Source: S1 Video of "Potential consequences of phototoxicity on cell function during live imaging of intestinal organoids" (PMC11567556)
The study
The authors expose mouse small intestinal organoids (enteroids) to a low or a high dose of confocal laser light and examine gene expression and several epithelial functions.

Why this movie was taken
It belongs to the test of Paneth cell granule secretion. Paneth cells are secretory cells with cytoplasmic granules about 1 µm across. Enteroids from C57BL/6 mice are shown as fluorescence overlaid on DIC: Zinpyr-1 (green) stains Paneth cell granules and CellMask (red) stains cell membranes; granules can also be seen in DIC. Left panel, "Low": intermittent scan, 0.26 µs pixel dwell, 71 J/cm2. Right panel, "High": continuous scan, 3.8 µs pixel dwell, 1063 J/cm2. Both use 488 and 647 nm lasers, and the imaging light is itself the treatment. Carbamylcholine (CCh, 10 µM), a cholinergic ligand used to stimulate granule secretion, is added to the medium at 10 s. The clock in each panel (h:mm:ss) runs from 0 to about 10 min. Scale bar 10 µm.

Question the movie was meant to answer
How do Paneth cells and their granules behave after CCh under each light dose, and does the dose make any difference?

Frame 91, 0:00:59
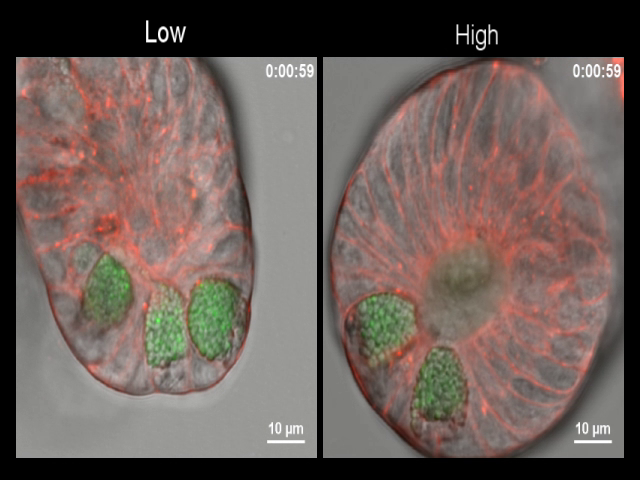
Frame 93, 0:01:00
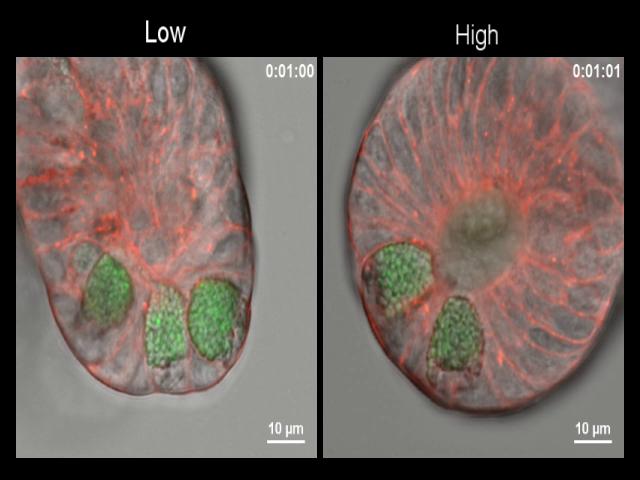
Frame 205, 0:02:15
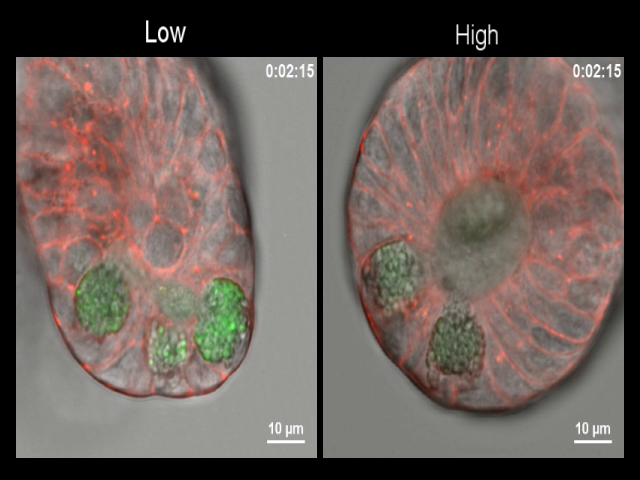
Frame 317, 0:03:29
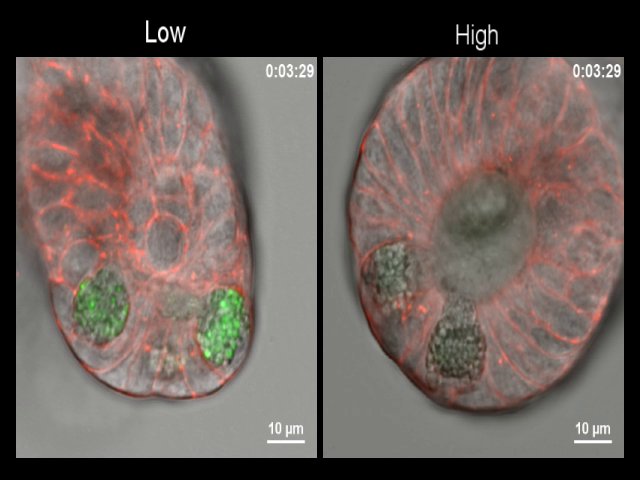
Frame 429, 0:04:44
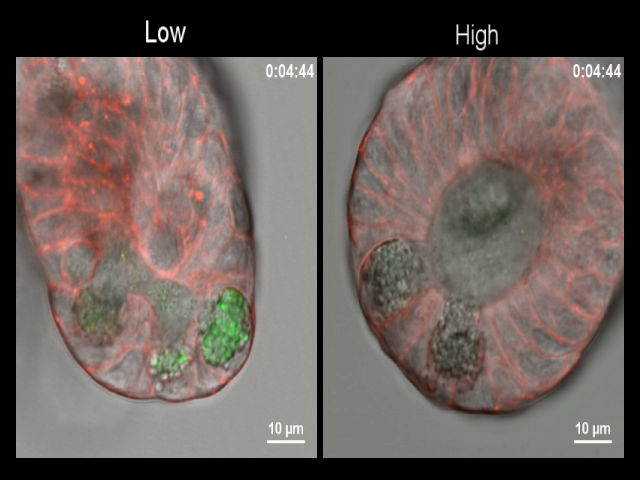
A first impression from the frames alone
Emptied Paneth apices stay open as cell-shaped cavities, which may mean compound exocytosis. Seen: in Low the faintly labelled pool takes a bounded, roughly polygonal shape where the apical granules had been. In High both cells keep their general outline while a smooth or granular space replaces apical granules, and the front of unreleased granules stays sharp and recedes inward. Inference: granules may fuse with one another and with the apical membrane, forming a deep cavity that opens to the lumen, rather than each fusing alone and leaving the membrane flat. The notes read the space as lumen; it may instead be an invagination within the former granule compartment. Retained membrane would have to line it, which these planes cannot show.

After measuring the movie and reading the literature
Some secreting Paneth cells empty from the top
In three of five stimulated gut Paneth cells, clear or loosely granular space took over where granules had been near the cell top, and in one it joined a flowing lumen, but the movie cannot show whether granules fused with one another.

Two things must come first. The tests that would show compound exocytosis, a luminal dye and an apical membrane marker, are not in this material. And the proposed cavity is not general: it grew without a focus change in 3 of 5 Paneth cells.

After carbamylcholine, granules go from the apex downwards. The front sinks from 15.4 to 8.4 um in the Low middle cell by frame 231 and by 8 um in the High lower cell, and DIC kymographs, which bleaching does not touch, agree. In these two cells and the High upper cell, smooth space gains part of the apical half of the old granule area (0 to 36%, 4 to 30%, 4 to 40% by frame 359). Percentages shift with threshold, and red bleaching inflates them in High. The Low left cell shows it only after a focus jump. In the Low right cell neighbouring tissue fills in instead.

The Low polygon is not one cell's outline followed in time. A wedge of neighbouring tissue separates it from the granules, and a funnel reaching them appears only after the jump at frames 365-369. In High the neck stays granular.

In one cell of five the pool is shown to be lumen: from frame 375 to 531 its particles drift together into the crypt passage while granules and epithelium stay still. The flow stops short of the funnel next to the granules. Funnel green resembles lumen more than cytoplasm, but glow is possible. No flow was found in High.

The best sign that the space lies inside a cell is in the paper's Fig 4a, where 1 of 4 pictured cells, under Low light, keeps a granule crescent around a hollow within its own outline.

The mechanism remains open. Red rises weakly at the Low granule front, which could be an apical membrane sitting directly on the granules; this would favour a sinking apex. Texture size does not grow in High cells, but in Low right it grows 26%, about what pairwise merging gives in a simulated control; swelling or focus could do the same. I put compound fusion at about 30% and one-by-one fusion at about 50%.

The paper measures only granule area and arrest under High light in the passages read. The group's earlier work states that apical granules go first. Sequential compound fusion is proven in pancreatic acinar cells. What may be new is the description of the vacated space, joined to flowing lumen in one cell.

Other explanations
1. Single granules fuse one by one with an apical membrane that sinks: about 50%. It gives the same front; the weak red at the front is compatible with it. Nothing here separates it from sequential compound fusion.
2. Lumen widening between cells, or cells shortening while neighbours stand proud: about 15% as sole cause. For: the pool is flowing lumen, the High neck lies between neighbours' shoulders, and neighbours fill in at Low right. Against: the Fig 4a cup inside one outline.
3. Granule-free intact apical cytoplasm, at least in the funnel: about 10-15%. For: smooth and static. Against: its green is about twice that of cytoplasm.
4. Focus change: certainly contributes to the Low shapes and makes the Low left result unusable; cannot cause the continuous recession between jumps.
5. Bleaching: affects green and red in High; cannot cause the DIC recession.
6. Light damage: not required, since a cup occurs in Low; may arrest the High front.

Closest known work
NEAREST: PMC6389922 (opened at passages), same assay with CCh in enteroids: 'Apical granules were released first', most within 10 min. So the receding order is known. Left as new: the description of the space left behind and its continuity with flowing lumen in one cell. Its figures and videos could not be viewed and may show the same space.
PMC3355174 (opened at passages): pancreatic acinar cells, CCK; tracer-proven sequential compound exocytosis, up to five granules. Proposed mechanism the same; cell type and proof differ.
PMC12866826 (opened at passages): carbachol-triggered compound exocytosis in colonic goblet cells.
PMC6155010 (opened at passages): in vivo Paneth degranulation over 60 min; no cavity in the passages returned.
PMC5681557 (abstract only): mast cells.
Older electron microscopy of Paneth cells was not found with these searches.

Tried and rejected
Green front in High after about frame 400: unusable, bleached. DIC-texture half-maximum on single profiles: unstable, not used. Flow in High spaces and in the first Low plane: none beyond tissue drift; this is negative for luminal flow there, and still gel would give the same result. Flow in the funnel: none. Low left replacement: fails in the first plane. Low right replacement: negative. Granule size: mixed, see best explanation; the control used a slightly different ring width, so compare percentages only. A check returned nothing and was rerun as a check. Fig 4a was judged by eye.

